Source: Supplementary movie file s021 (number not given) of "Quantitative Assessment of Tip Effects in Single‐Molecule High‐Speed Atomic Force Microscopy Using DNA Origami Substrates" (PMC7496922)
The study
The authors use DNA origami carrying biotin to measure whether the rapidly scanned AFM tip affects streptavidin-biotin binding, varying line rate and set point ratio.

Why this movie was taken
It is one of a series of continuous scans at different settings. No cells are present. Triangular DNA origami lie on mica in liquid with excess streptavidin, after at least 1 h of incubation. Each triangle consists of three trapezoids; each trapezoid has a single biotin at its centre (monodentate site) and a biotin pair at one corner (bidentate site). Streptavidin on the origami appears as small spots. There is no fluorescence; the colour scale presumably shows height, brighter being higher. Single panel, 1 x 1 µm, free amplitude 3.3 nm. The printed clock runs from 25 to 614 s over 24 frames, about 25.6 s each, which for 512 lines implies a line rate of 20 Hz (inferred). The set point ratio (0.7, 0.8 or 0.9) is not known. Scale bar 200 nm.

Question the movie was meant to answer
Does streptavidin occupancy of the single- and paired-biotin sites change during continuous scanning at this setting?

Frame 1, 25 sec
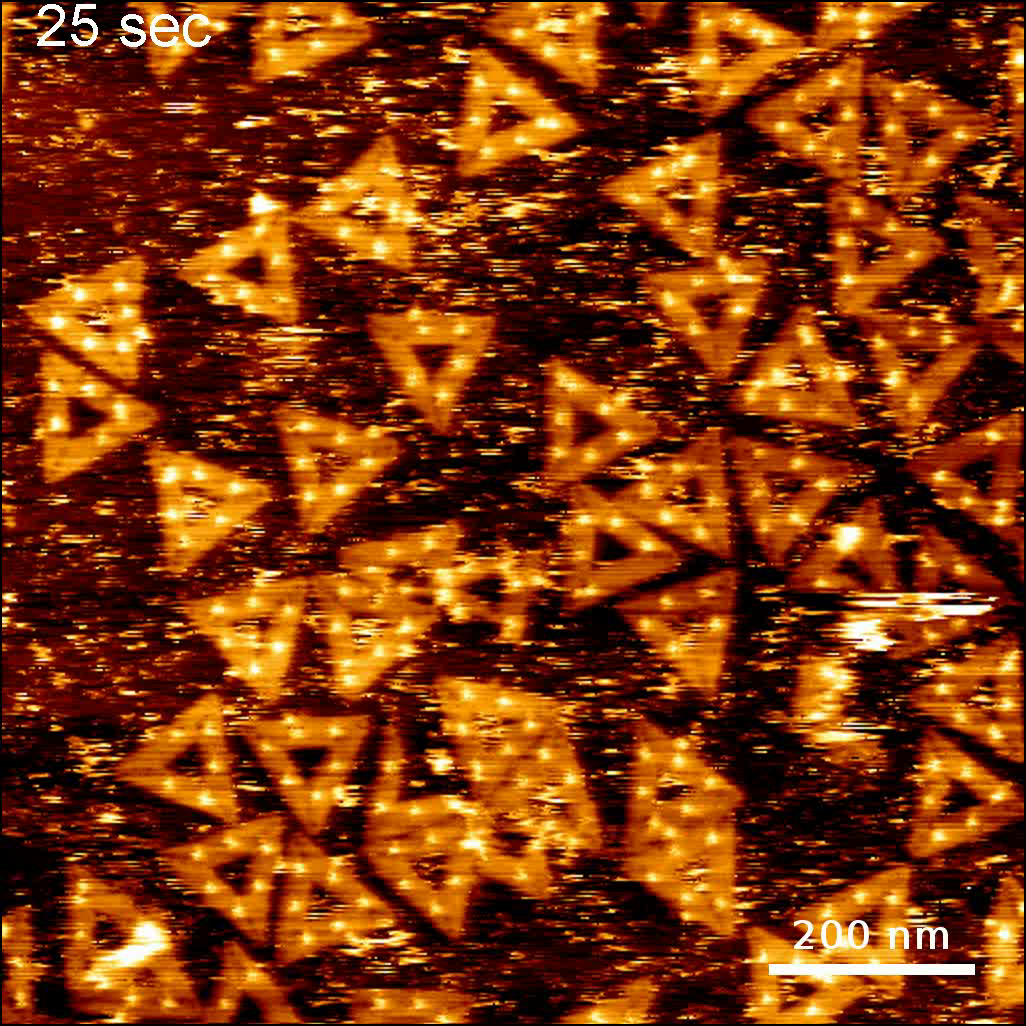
Each triangular DNA origami is a pegboard for streptavidin, with six designed sites: a single biotin at the centre of each trapezoid and a biotin pair at one corner of each. Streptavidin is a tetramer with four biotin pockets; one pocket holds it at a single-biotin site, while two can engage a pair. Known unforced dissociation is extremely slow, typically hours to days, so little spontaneous loss is expected over ten minutes. The tapping tip adds energy and lateral force that could speed unbinding, more so where one bond carries the load. It could also hinder binding, but free streptavidin can refill vacated sites, so occupancy reports the balance of loss and rebinding.

At 25 s the system is already heavily loaded. Most triangles are intact and carry several discrete streptavidin spots along their arms and near their corners, with some apparently close to the full six. Others show fewer, but a missing spot could be an unbound site, an inactive or absent biotin, or a protein missed by the scan. Short streaks on the mica between origami probably come from loosely adsorbed streptavidin moving between scan lines, whereas the origami-bound spots hold still. A few tall, smeared masses, probably aggregates, obscure neighbouring triangles. One frame cannot yet reveal turnover.

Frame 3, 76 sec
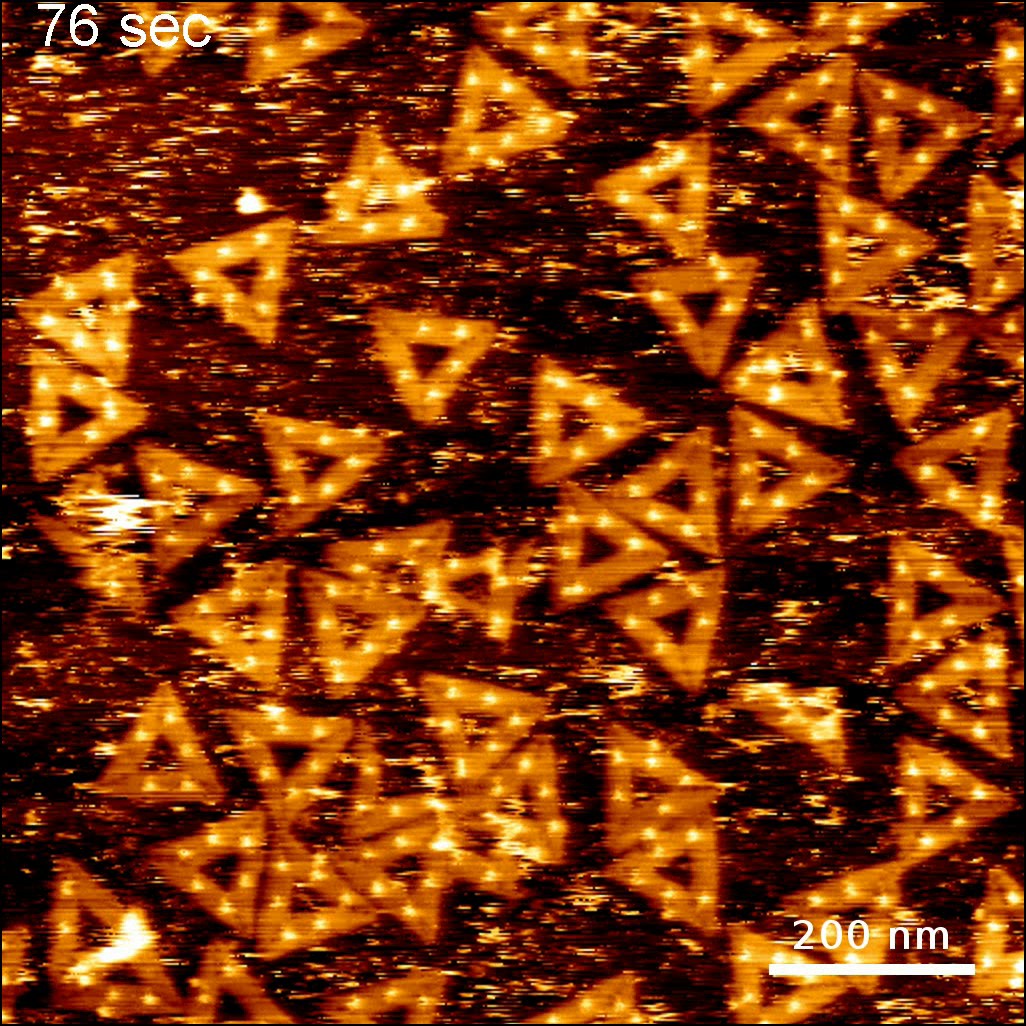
The weakest link so far is the origami's hold on the mica, not streptavidin's hold on biotin. Several triangles turn or slide between scans while still carrying their streptavidin: one in the upper left turns by 51 s, and one in the lower left turns only between 51 and 76 s. This supports attachment to the DNA and refines the earlier note, since the spots are fixed relative to the triangle, not the surface. Origami are commonly held on mica by cation bridges, which thermal motion and tip pushes could loosen; these frames cannot separate the two.

The crowded patch on the right clears as a tall mass and a partial triangle disappear by 76 s, while an intact, loaded triangle occupies space beside it. A tall mass that turns between scans looks more like a distorted or folded origami than a simple aggregate. Another smeared mass appears on the left by 76 s, probably newly landed or displaced material. Overall loading shows no clear decline, but balanced loss and refilling remain possible.

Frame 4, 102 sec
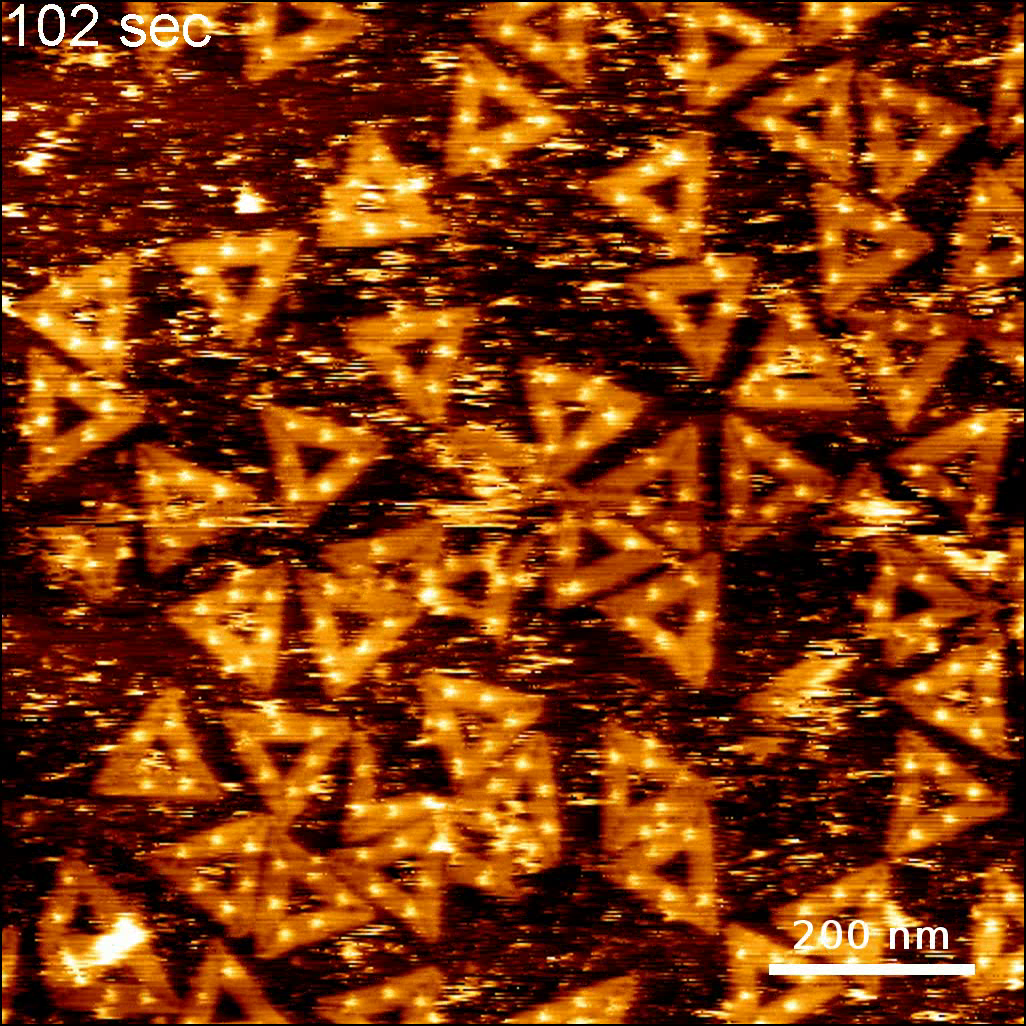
Streptavidin stays on its biotins while the DNA origami beneath it keep shifting. The upper-left triangle turns again, carrying its spots, and a loaded triangle nearer the centre swings by roughly 15° while its centre moves only about 10 nm. In the central cluster, two triangles keep six spots and the lowest keeps five, so most sites show no net change in occupancy, although unseen loss and refilling between scans remain possible.

The middle triangle of this cluster keeps its five streptavidins. One of the pair along its upper-left arm looks faint because a nearby smeared object disturbs the same scan lines. Its lower arm has been bare since the first scan, so that gap reflects a site that was already empty, not fresh unbinding.

The mass on the left is largely gone, leaving a ragged remnant, while new smears appear beside the central cluster and near the right edge. These are probably weakly adsorbed, damaged origami or protein-DNA clumps drifting or being pushed. The folded-looking object at lower right changes orientation again, so it too is poorly anchored.

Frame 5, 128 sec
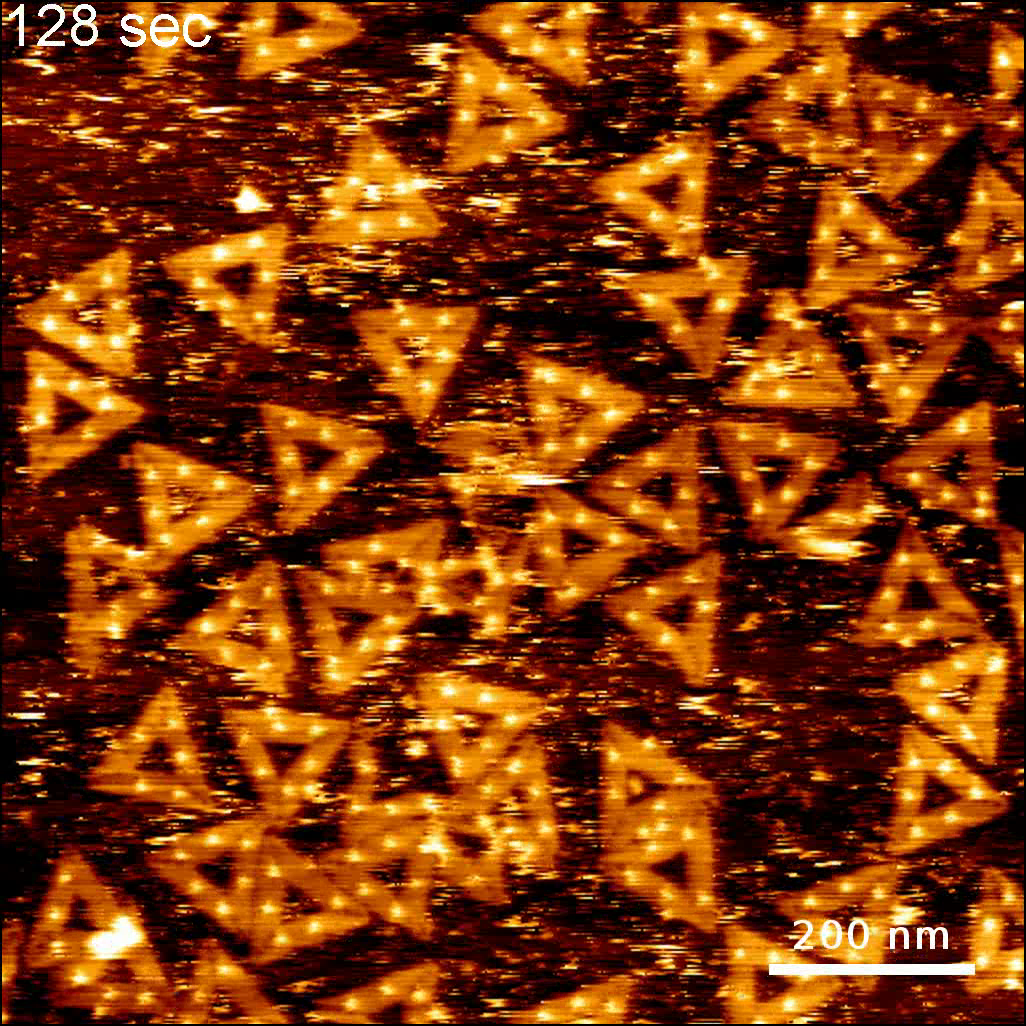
The DNA origami keep pivoting on the mica while streptavidin stays on its biotins. Right of the central cluster, a triangle that pointed right now points down and carries about six spots in both scans. Another near the right edge has gone from pointing right to pointing up. It was smeared at 102 s but now shows five or six clear streptavidins, so some of the earlier ambiguity came from motion during the scan rather than empty sites. The upper-left triangle turns yet again, consistent with a weak cation-mediated hold on mica that thermal motion or tip pushes can overcome.

On the left, the ragged "remnant" now resolves as a roughly triangular, streptavidin-bearing origami. It was therefore probably mobile or poorly anchored rather than debris, although a replacement is possible.

In the central cluster the lowest triangle keeps five spots. The middle one also shows five, with both members of the upper-left pair now distinct, which confirms that it lost nothing at 102 s. Overall occupancy shows no clear decline.

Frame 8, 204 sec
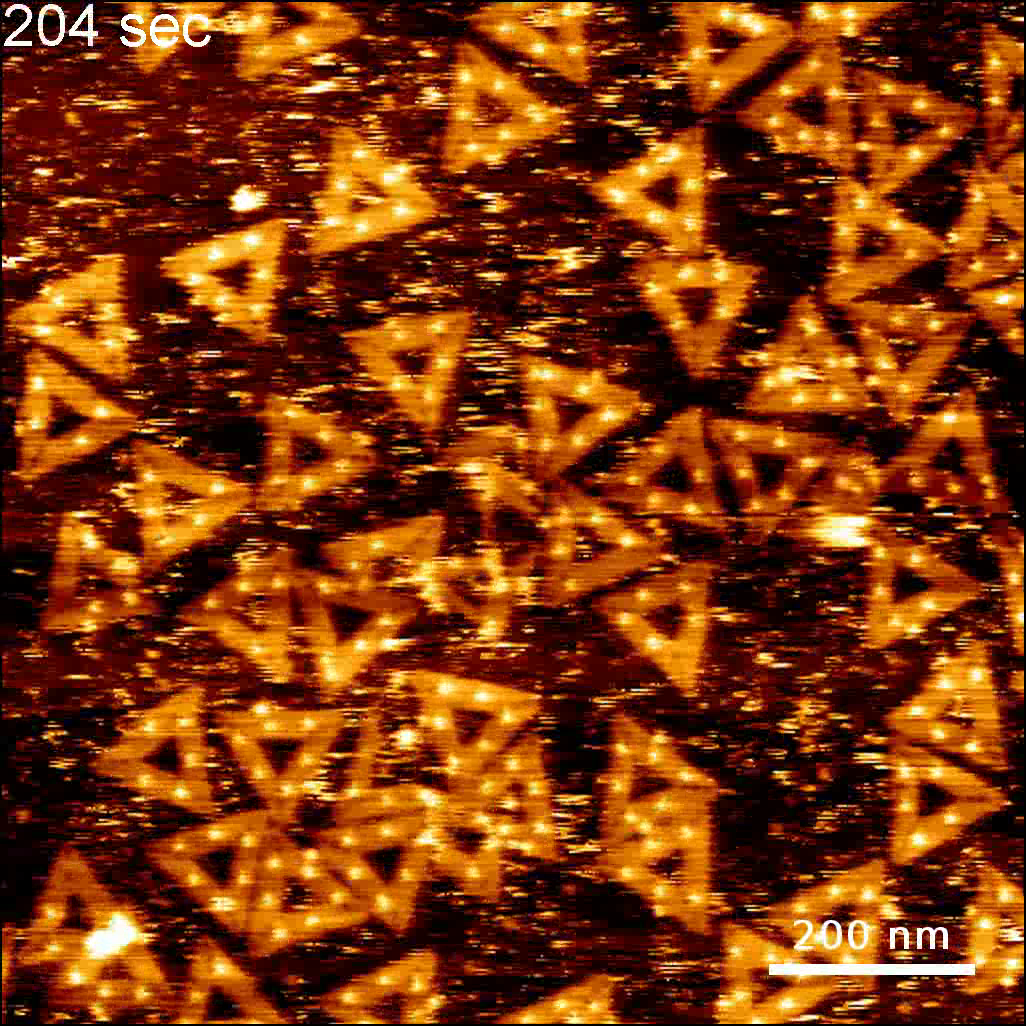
Lasting losses of streptavidin begin here, although the field stays heavily loaded. The lower member of the pair at the right edge goes from six streptavidins to five: the one near its tip is gone at 153 s and stays gone at 179 and 204 s. An origami on the left loses one from the middle of an arm by 179 s, and the upper member of the pair at the left edge loses one by 204 s. Unbinding, perhaps helped by the tip, fits best, though damage to the biotin strand would look the same. The reverse also occurs: a downward-pointing origami right of centre fills an empty site on its upper arm by 153 s and keeps it, so free streptavidin can still bind.

Origami also let go of the mica and re-settle in separate steps. The one near the right edge swings from pointing left to pointing up by 153 s; one below it swings from up to right only by 179 s; an upper-left one turns by 204 s, showing its central opening. This stop-and-go pattern suggests brief breakage and re-formation of surface contacts. Because the triangles look nearly three-fold symmetric, each turn may be only about 30°.

The middle origami of the central group still shows about five spots.

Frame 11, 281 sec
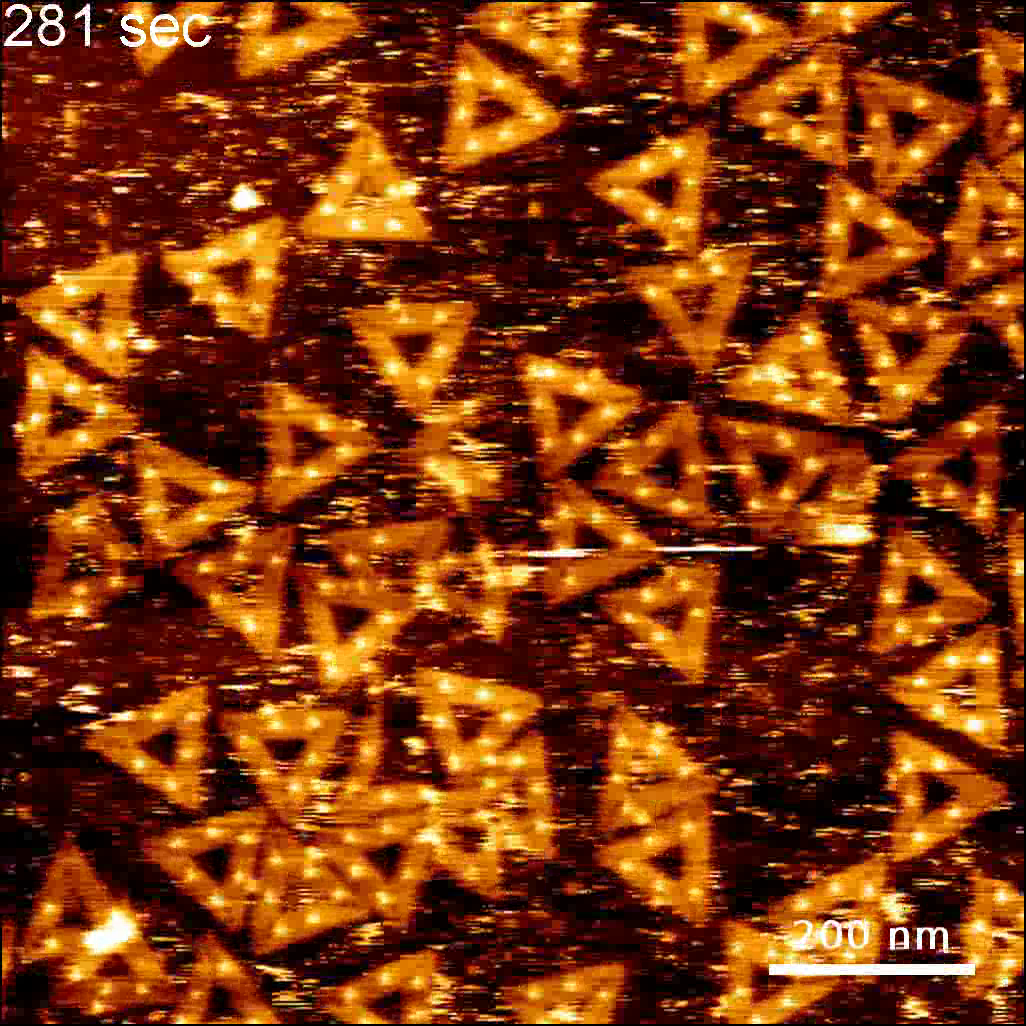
Streptavidin now leaves a few origami for good while most sites hold. The right-pointing origami left of centre carried six at 179 s; the one midway along its left arm fades by 204 s and is gone by 230 s. The upper member of the pair at the left edge, which had already lost one, drops to four by 230 s. The upper of two stacked origami right of the lower cluster loses one by 281 s. Each site was filled for several scans beforehand, so unbinding or loss of the biotin strand fits better than biotins missing from the start. The stacked origami barely moves as it loses its protein, so slippage is not required.

The DNA origami also keep re-seating. The upper-left one swings to point up by 230 s and then holds, two streptavidins staying put along its base arm. The origami near the right edge turns from pointing up to pointing left; lower down, the upper member of a pair makes a similar turn and the pair separates, both still carrying spots. Neighbours packed together probably constrain each other.

The distorted object near the centre contracts from a sheet with tall material into a compact clump by 281 s, probably a damaged origami that folded further or lost a part. The lowest and middle triangles of the central cluster keep about five spots, although a bright streak, perhaps loose material dragged by the tip, crosses the middle one at 281 s.

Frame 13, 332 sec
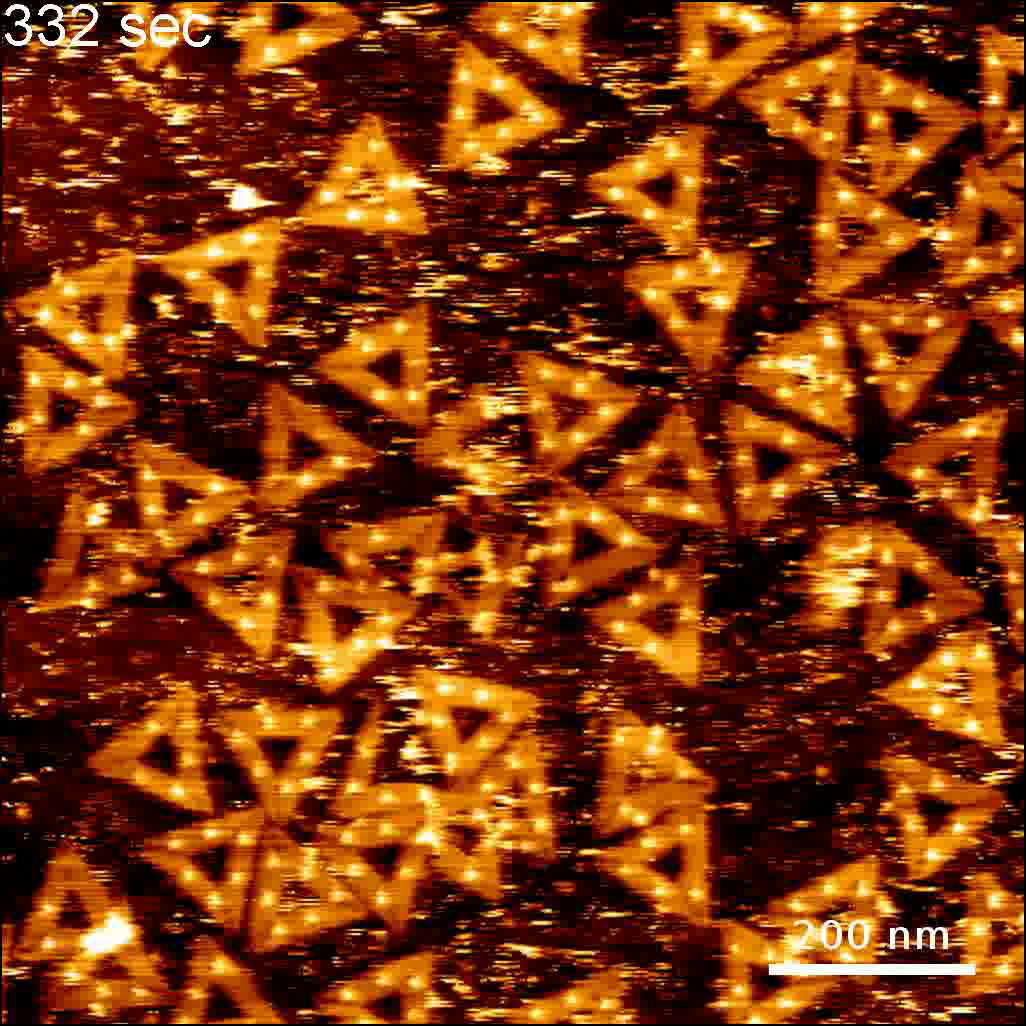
Loosely held material on the mica has moved on and left a well-loaded triangle behind. The tall mass beside the right-hand member of the central group is still there at 307 s but gone at 332 s, exposing an intact, right-pointing origami with about six streptavidins. A similar smeared mass now sits beside another triangle farther right, probably the same object after drifting or being pushed.

The DNA origami also keep re-seating. One member of the central group rotates by 307 s and holds; a triangle left of it turns only by 332 s, still carrying spots. The distorted object beside that triangle spreads out again, so its earlier compaction was at least partly reversible, weakening my reading of permanent folding or loss.

Slow loss of streptavidin continues. The right-pointing origami left of centre loses a second one, from near a corner, by 307 s, and an origami near the upper right loses the one at its tip by 332 s. Both lie at corner positions, where the biotins are probably paired, so two bonds do not make a site immune. With the streak gone, the middle origami of the central group shows five spots and a lower arm that has been bare since 25 s, which suggests missing or inactive biotins there rather than unbinding.

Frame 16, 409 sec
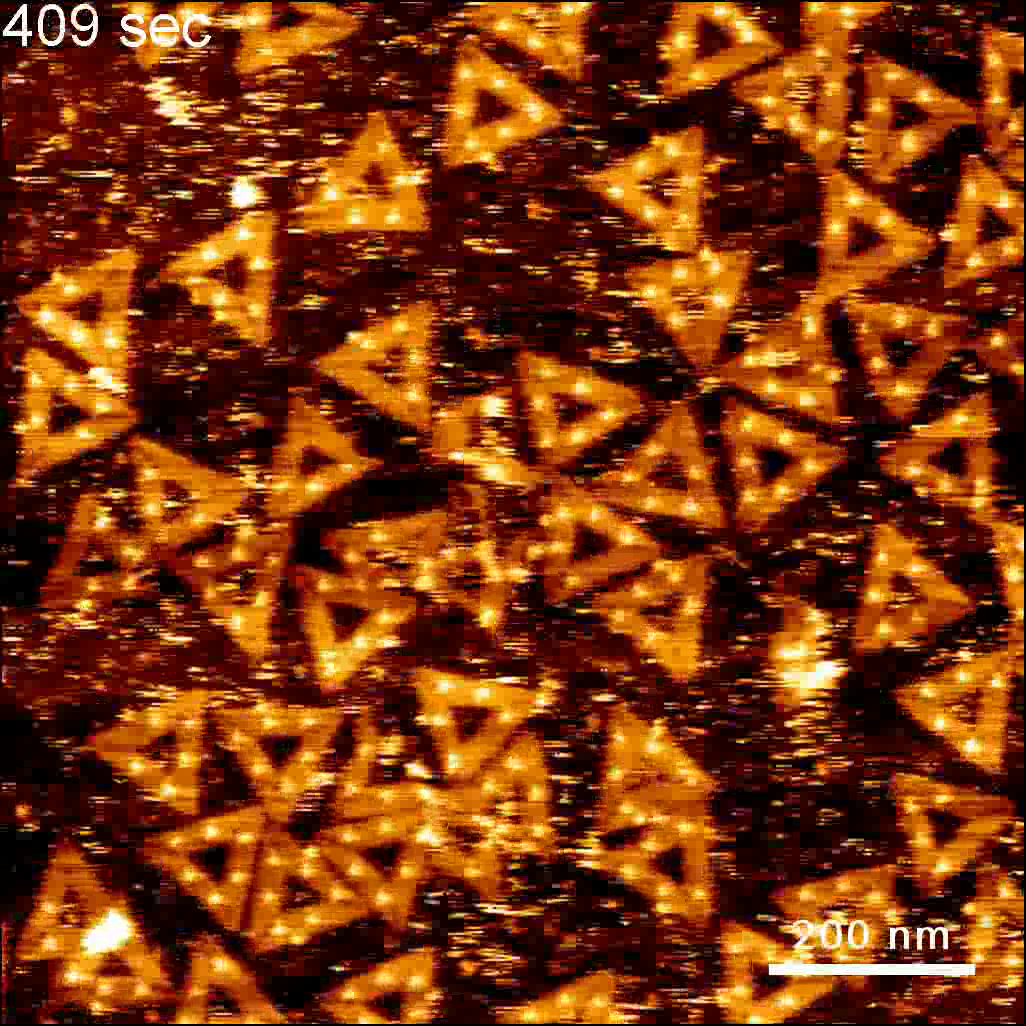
Loose material and a bound origami part company here, with the origami keeping most of its streptavidin. The tall mass touching the triangle right of the central group pulls clear by 358 s. It begins abruptly partway down that scan, so it probably jumped or was pushed during imaging, then looks smaller and lies farther from the central group by 384 s and stays nearby. The triangle it leaves behind is intact, with about five spots, so the mass was a separate object, probably a crumpled origami or protein-DNA clump. Freed of it, the triangle turns slightly.

Mica anchoring remains weak: an origami near the top right turns to point right only by 409 s, while one at lower right swings to point right and then swings back, so pivoting is reversible.

Three origami on the left side each lose a streptavidin by 358 s. The upper-left one goes from six to five while barely turning. The right-pointing one left of centre is down to about three, two of them bright along one arm, and still points right, so its losses came without a large swing. The origami at the top of the crowded lower cluster loses one by 384 s. The right-hand member of the central group still holds about six. The middle one's lower arm stays bare despite excess streptavidin, which favours missing or inactive biotins.

